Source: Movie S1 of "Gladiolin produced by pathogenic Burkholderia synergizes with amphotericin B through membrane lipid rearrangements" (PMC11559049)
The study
The authors ask how gladiolin, a polyketide antibiotic made by the bacterium Burkholderia gladioli, and the antifungal drug amphotericin B act on fungi and on lipid membranes, alone and together. Part of the work uses artificial membranes instead of cells.

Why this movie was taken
It is the control (DMSO solvent, no drug) for a set of drug-treatment movies. A supported lipid bilayer of POPC and ergosterol (80:20) on a mica disk, in buffer, is imaged by atomic force microscopy (peak force mode). There are no cells and no fluorescent markers. Colour shows surface height: darker is lower, yellow is higher. Black spots are areas where the bilayer did not form on the mica. Single panel, field about 5 × 5 µm, 256 scan lines; scale bar 2 µm. The observation period given is 120 min; no clock is printed and the interval between scans is not stated. Many video frames are repeats (about 44 distinct images).

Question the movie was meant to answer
What, if anything, happens to the topography of the bilayer over the imaging period without drug?

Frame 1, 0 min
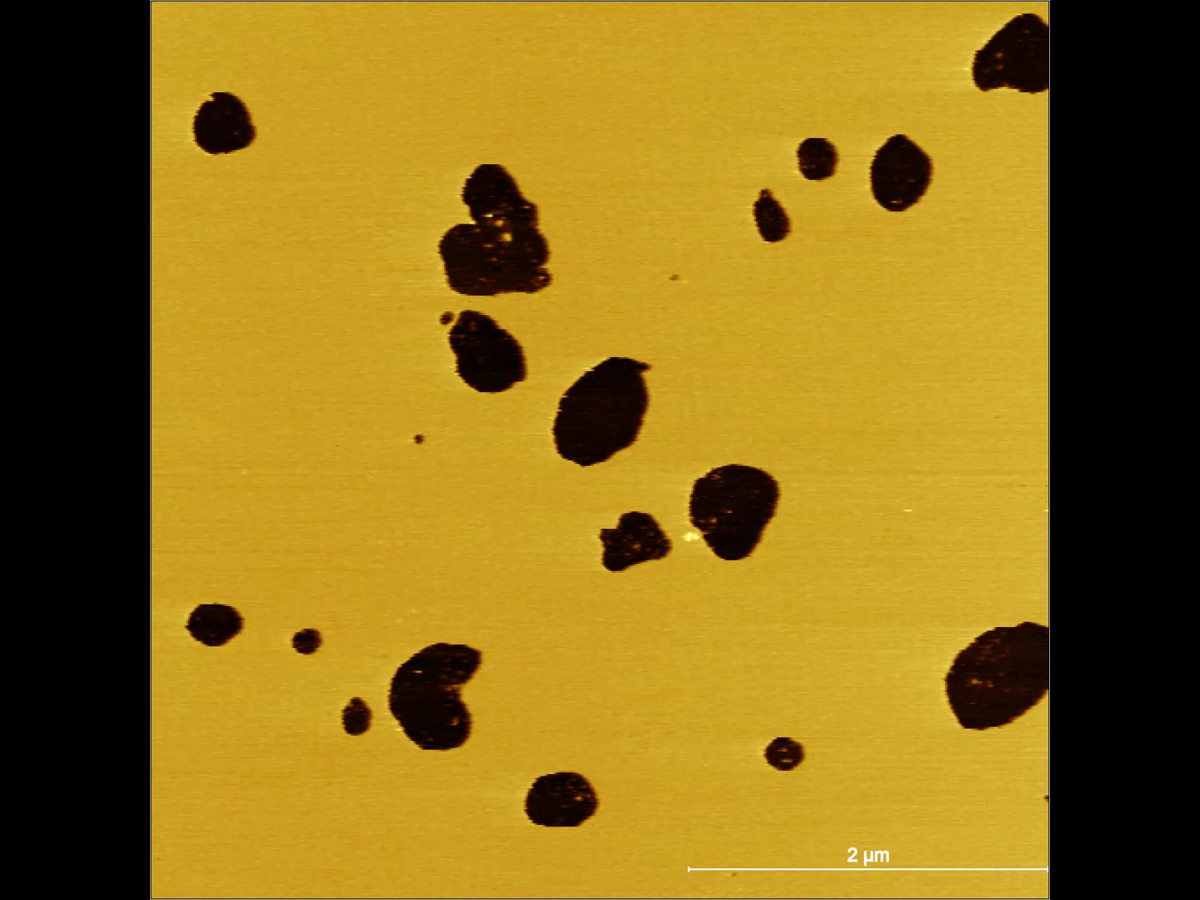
The system is a single artificial membrane, two lipid leaflets resting on mica, probably over a thin film of water. POPC, an unsaturated phospholipid, keeps it fluid, while ergosterol, the main sterol of fungal membranes, slots between the acyl chains and orders them. Without proteins or metabolism, any change must come from lipid diffusion, edge energy, contact with the mica, material in the buffer or the scanning tip. From other work, amphotericin B is known to bind ergosterol, forming pores or drawing sterol out of the bilayer. This DMSO control asks how stable the same membrane is without drug, so that later pits, thinning or deposits can be assigned to the drugs.

At the start, the lipid forms one continuous sheet of nearly uniform height, with no separate raised or lowered domains, as expected if POPC and ergosterol mix well at this scale. It is interrupted by about eighteen gaps, most 0.15 to 0.7 µm across. Many are round or oval, consistent with line tension shortening the exposed edge, but lobed and notched ones suggest edges pinned to the mica or incomplete merging of patches. Small raised specks inside several gaps, and one beside a gap, are probably lipid remnants or adsorbed vesicles.

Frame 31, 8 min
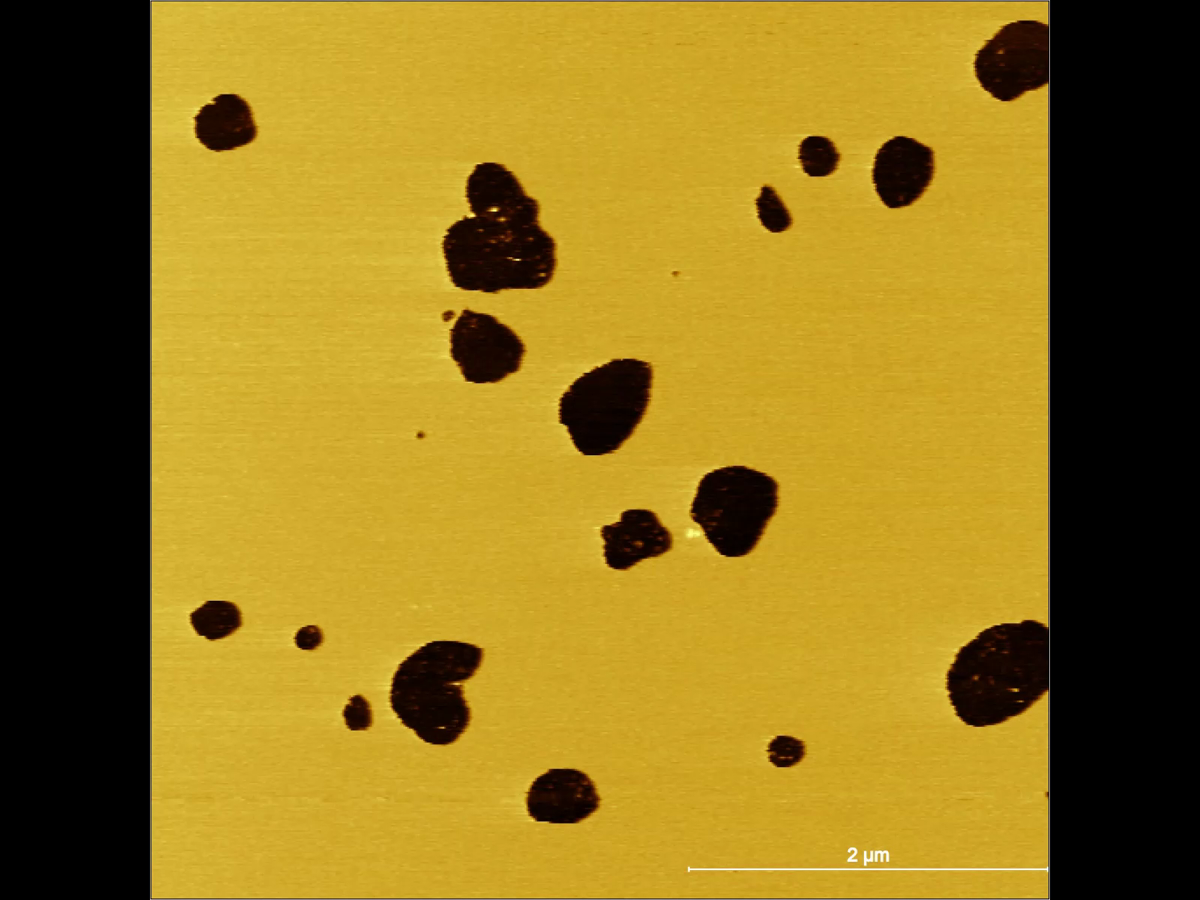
The bilayer is relaxing at its free edges while its continuous part stays intact. Lipids at a gap's rim are under line tension, so a fluid membrane flows to shorten and smooth exposed edge. The central oval gap has lost its pointed corner, shortened along its longest line from about 0.7 to 0.6 µm and given up some 15% of its area, mostly by advance of the sheet at its lower left. The gap beneath the lobed one has become rounder and about 14% smaller, and a small teardrop-shaped gap farther up has lost its narrow neck. The lobed gap's ragged lower margin has also smoothed, so the sheet is mobile enough to remodel within minutes.

This relaxation is uneven. The kidney-shaped gap keeps its deep notch and the small ragged gap keeps its lobes, probably because adsorbed material or the mica pins those rims. Where gaps shrink, lipid probably spreads in from the surrounding sheet or from adsorbed remnants; tip-assisted spreading is also possible. The sheet shows no new holes or thinned domains, so without drug the early trend is slight healing, not damage.

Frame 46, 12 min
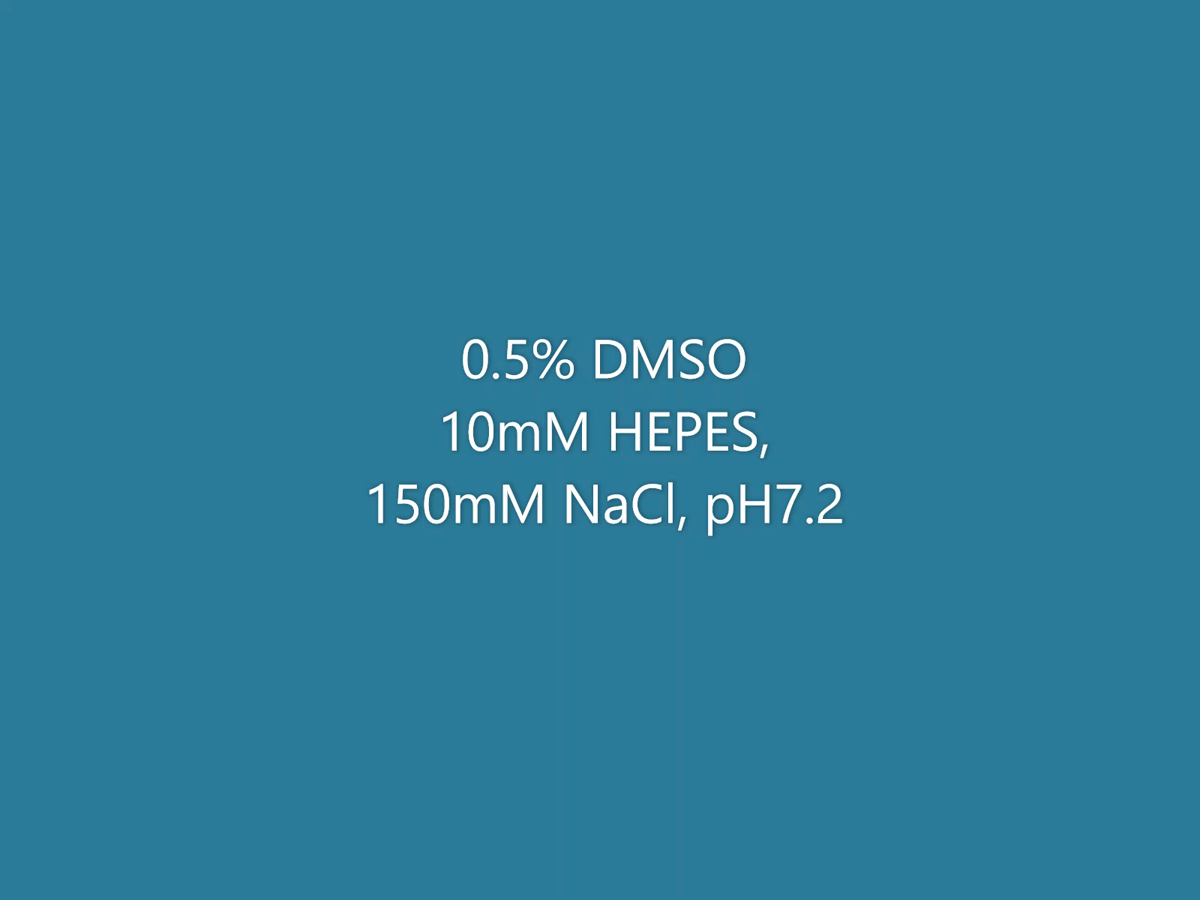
The membrane is now probably meeting the drug solvent: a title card gives 0.5% DMSO in 10 mM HEPES, 150 mM NaCl, pH 7.2. The bilayer itself is not shown, and its last view is the 8 min scan again, so no new change can be read. The card's position suggests that the three earlier scans were a baseline before DMSO; in the companion gladiolin movie a card naming the drug also follows three scans. The rim smoothing and slight gap shrinkage seen so far therefore probably happened in buffer, without solvent.

The salt partly screens the charge on the mica, and the buffer keeps the zwitterionic POPC headgroups near neutral pH. In other work, DMSO at much higher concentrations, up to about 10 mol%, loosens and thins bilayers, and it dehydrates the lipid headgroups (reviewed in PMC7376087). At 0.5%, about 70 mM, I would expect little effect. New holes, thinning or faster edge movement in the next scans would argue against that.

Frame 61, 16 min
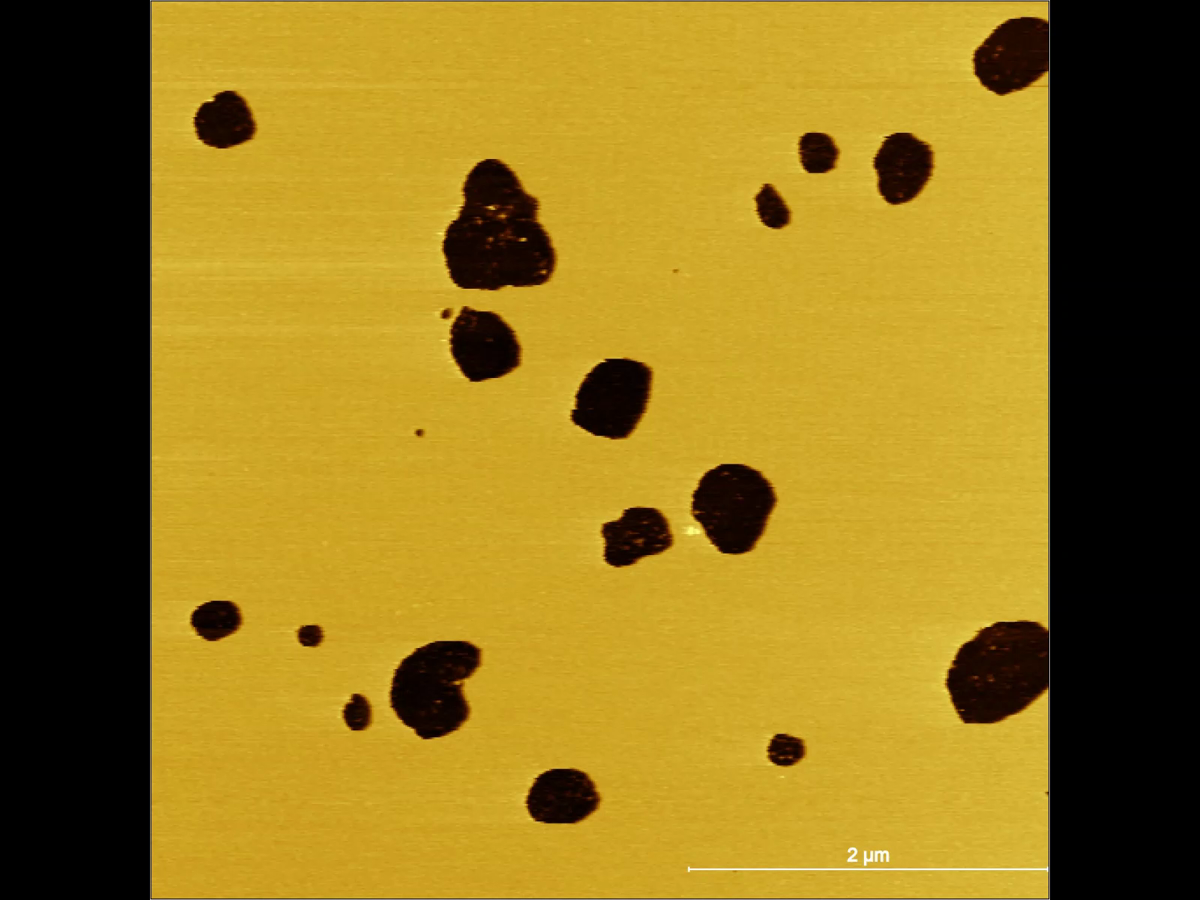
The bilayer closes more of its central gap in what is probably the first scan with 0.5% DMSO. The sheet has advanced over the lower-left part of this gap, which falls from about 0.62 to 0.52 µm along its longest line and loses about a quarter of its area, while its upper and right rims barely move. Such one-sided closure suggests that line tension draws in the free stretch of rim while adhesion or pinning holds the rest. The same shrinkage was already under way before the card, and the true time between these two scans is unknown, so faster closure cannot be credited to the solvent.

The ragged and kidney-shaped gaps largely keep their outlines, and a raised speck sits at the kidney's notch, which supports pinning by adsorbed lipid or debris, though it is not proof. The sheet's height is still nearly uniform, with no broad thinning or raised domains, so POPC and ergosterol still appear well mixed at this resolution. Three tiny pits, roughly 25 to 70 nm wide, lie outside the main gaps. They were already there in the baseline scans, so they are probably small formation defects and not solvent damage.

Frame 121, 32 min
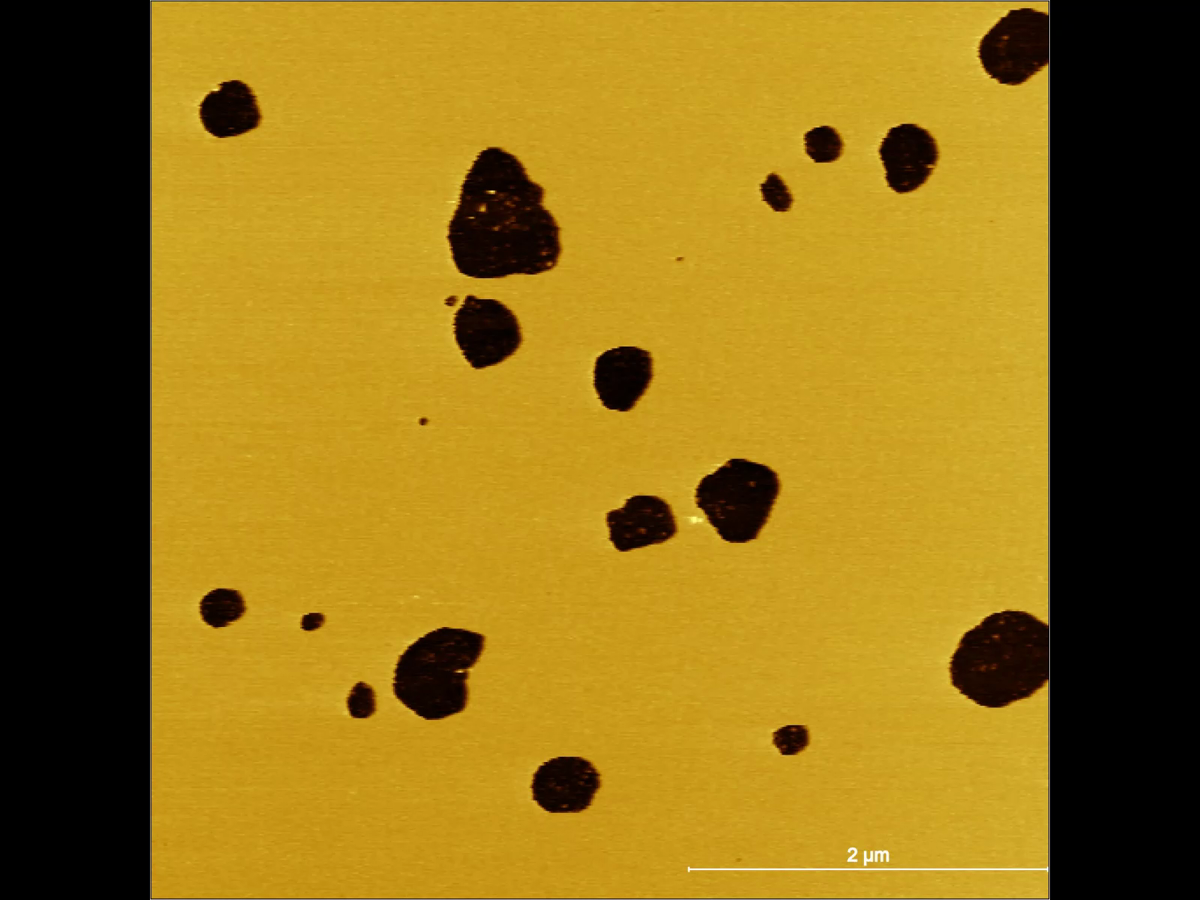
The membrane is still slowly healing in the DMSO buffer. The central gap narrows from about 0.45 to 0.35 µm across, losing roughly 40% of its area in steps: its lower-left corner is drawn in first, then the rim rounds and moves inward. Line tension probably drives this, since closing a gap removes exposed edge. Several small gaps also shrink slightly, and none clearly expands to pay for it, so the lipid probably comes from outside the field or from adsorbed material, perhaps spread by the tip.

At the lobed gap, the sheet's inward bulges at the waist retreat, leaving a smoother, more triangular outline of nearly the same size: edge is shortened without closure. The central gap has a mostly clean floor, whereas the speck-filled ragged gap and the kidney-shaped gap's speck-marked notch change less, supporting pinning. The tiny pits persist without growing or multiplying, so 0.5% DMSO causes no visible damage here.

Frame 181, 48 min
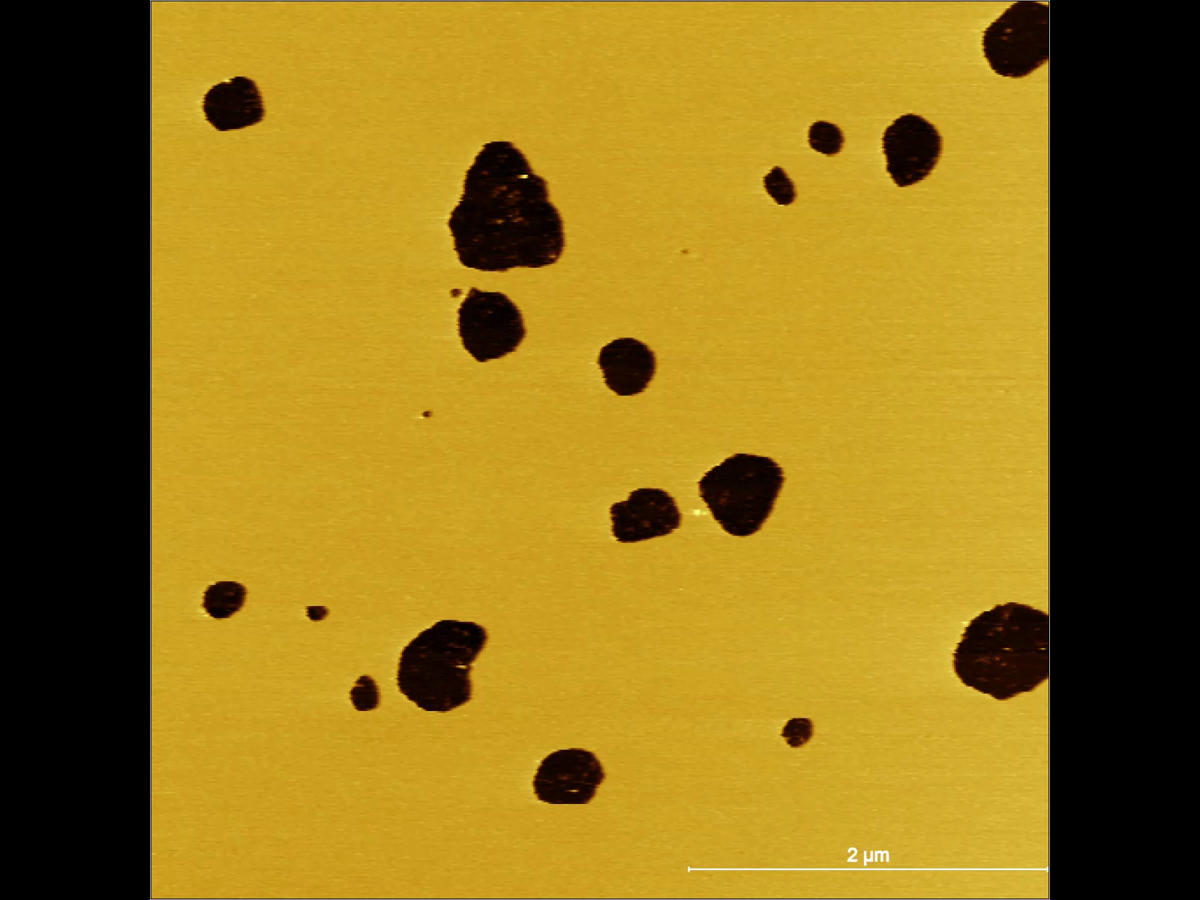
The membrane is still healing at its edges, but more slowly, and mostly by changing shape. The central gap keeps its width of about 0.3 µm and stays teardrop-shaped for most of the interval, then loses its lower point abruptly near the end and becomes almost round, with only slightly less area. A hold followed by a sudden release suggests that a pinned stretch of rim came free and line tension then pulled it straight. The kidney-shaped gap's upper corner also blunts, yet its speck-marked notch remains, as pinning there would predict.

A few of the smallest gaps shrink slightly. Their tighter curvature gives line tension more inward pull, although the change is only a pixel or two. The larger gaps hold their size, so lipid supply or adhesion to the mica probably limits closure. In the 44 min scan alone, a raised particle sits inside the triangular gap right of centre; it is probably a vesicle or lipid aggregate that adsorbed loosely to the mica and then left or was swept away by the tip. The sheet stays uniform in height and the tiny pits do not grow, so there is still no visible damage from the solvent.

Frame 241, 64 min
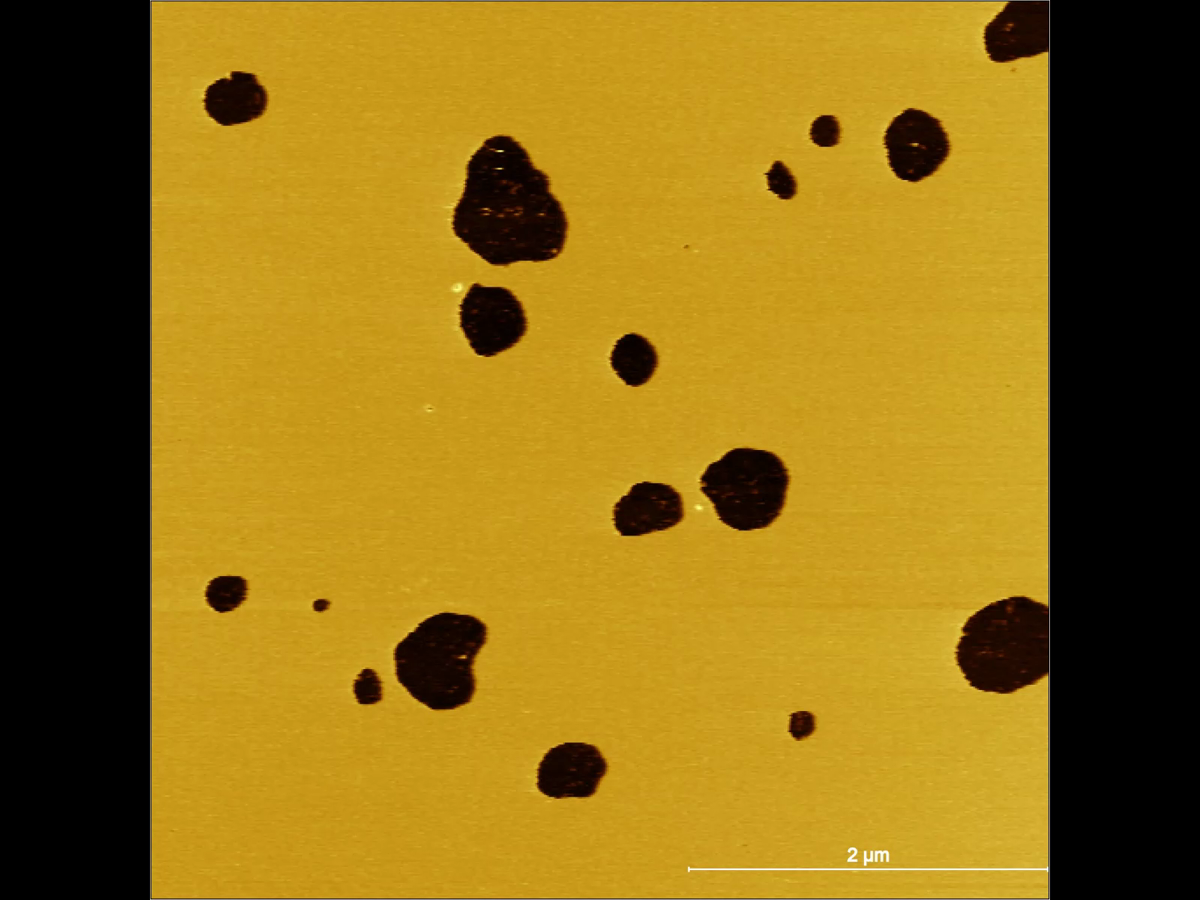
The membrane is now redistributing its gaps as well as healing them. The central gap holds at about 0.3 µm until the last scan, then loses roughly a quarter of its area, and the smallest left-hand gap also shrinks. Meanwhile the triangular gap right of centre becomes rounder and about 11% larger, and the kidney-shaped gap grows by about 12% as the sheet backs away along its outer margin, opposite the notch. Gaps in this field now open as others close, and the summed area of the whole gaps changes by only about 1%, so this membrane itself may supply some of the lipid: line tension pulls hardest on tightly curved rims, favouring closure of small gaps at the expense of large ones.

These changes accompany poor tip tracking, so tip-assisted spreading remains possible; the briefly shallow floors are a tracking effect, not lipid filling. In the same disturbed scans, at about 56 and 60 min, two tiny pits turn into raised specks, probably plugged by lipid or debris, while a third persists faintly. The sheet shows no thinning or clear new holes, arguing against solvent damage.

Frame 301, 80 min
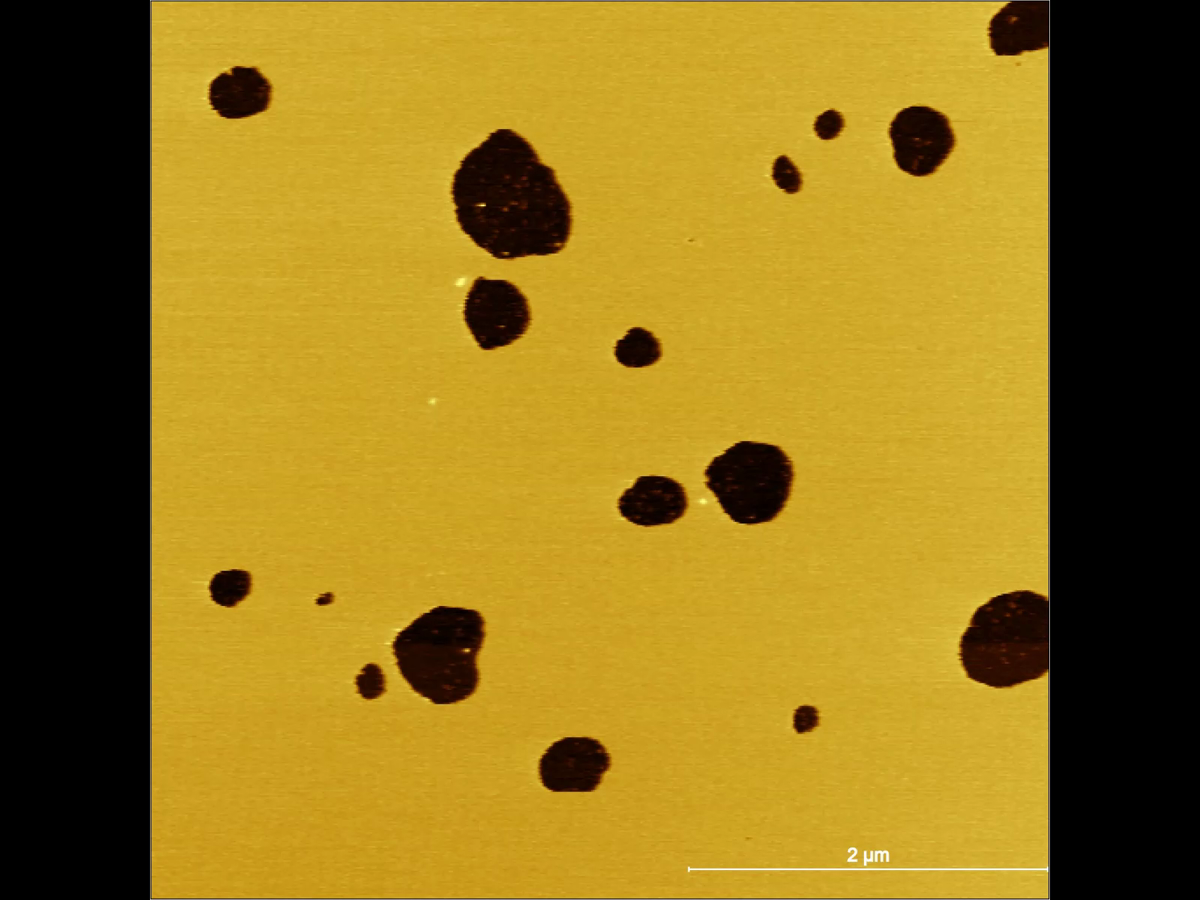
The membrane keeps shifting toward fewer curved edges, with lipid leaving a large gap's rim as a small gap closes. The central gap flattens early, from about 0.25 × 0.29 to 0.25 × 0.22 µm, losing roughly a quarter of its area, and then nearly stops. The lobed gap follows more gradually: the sheet retreats at its upper left until the narrow top becomes a broad, slightly larger oval. The area opened there is similar to that lost centrally, so local lipid transfer is plausible, though two gaps alone cannot prove it.

Line tension also rounds the gap beside the triangular one, whose lower-left corner is drawn in late. The upper-left gap keeps the small notch at its top. The kidney-shaped gap's notch grows shallower, from about 45 to 30 nm, because the sheet advances over the gap's upper arm; the rim at the speck itself stays put, supporting pinning there. But the lobed gap's rim moves despite its speckled floor, so floor specks alone do not pin an edge. The sheet shows no thinning or clear new holes, and one tiny pit persists without growing.

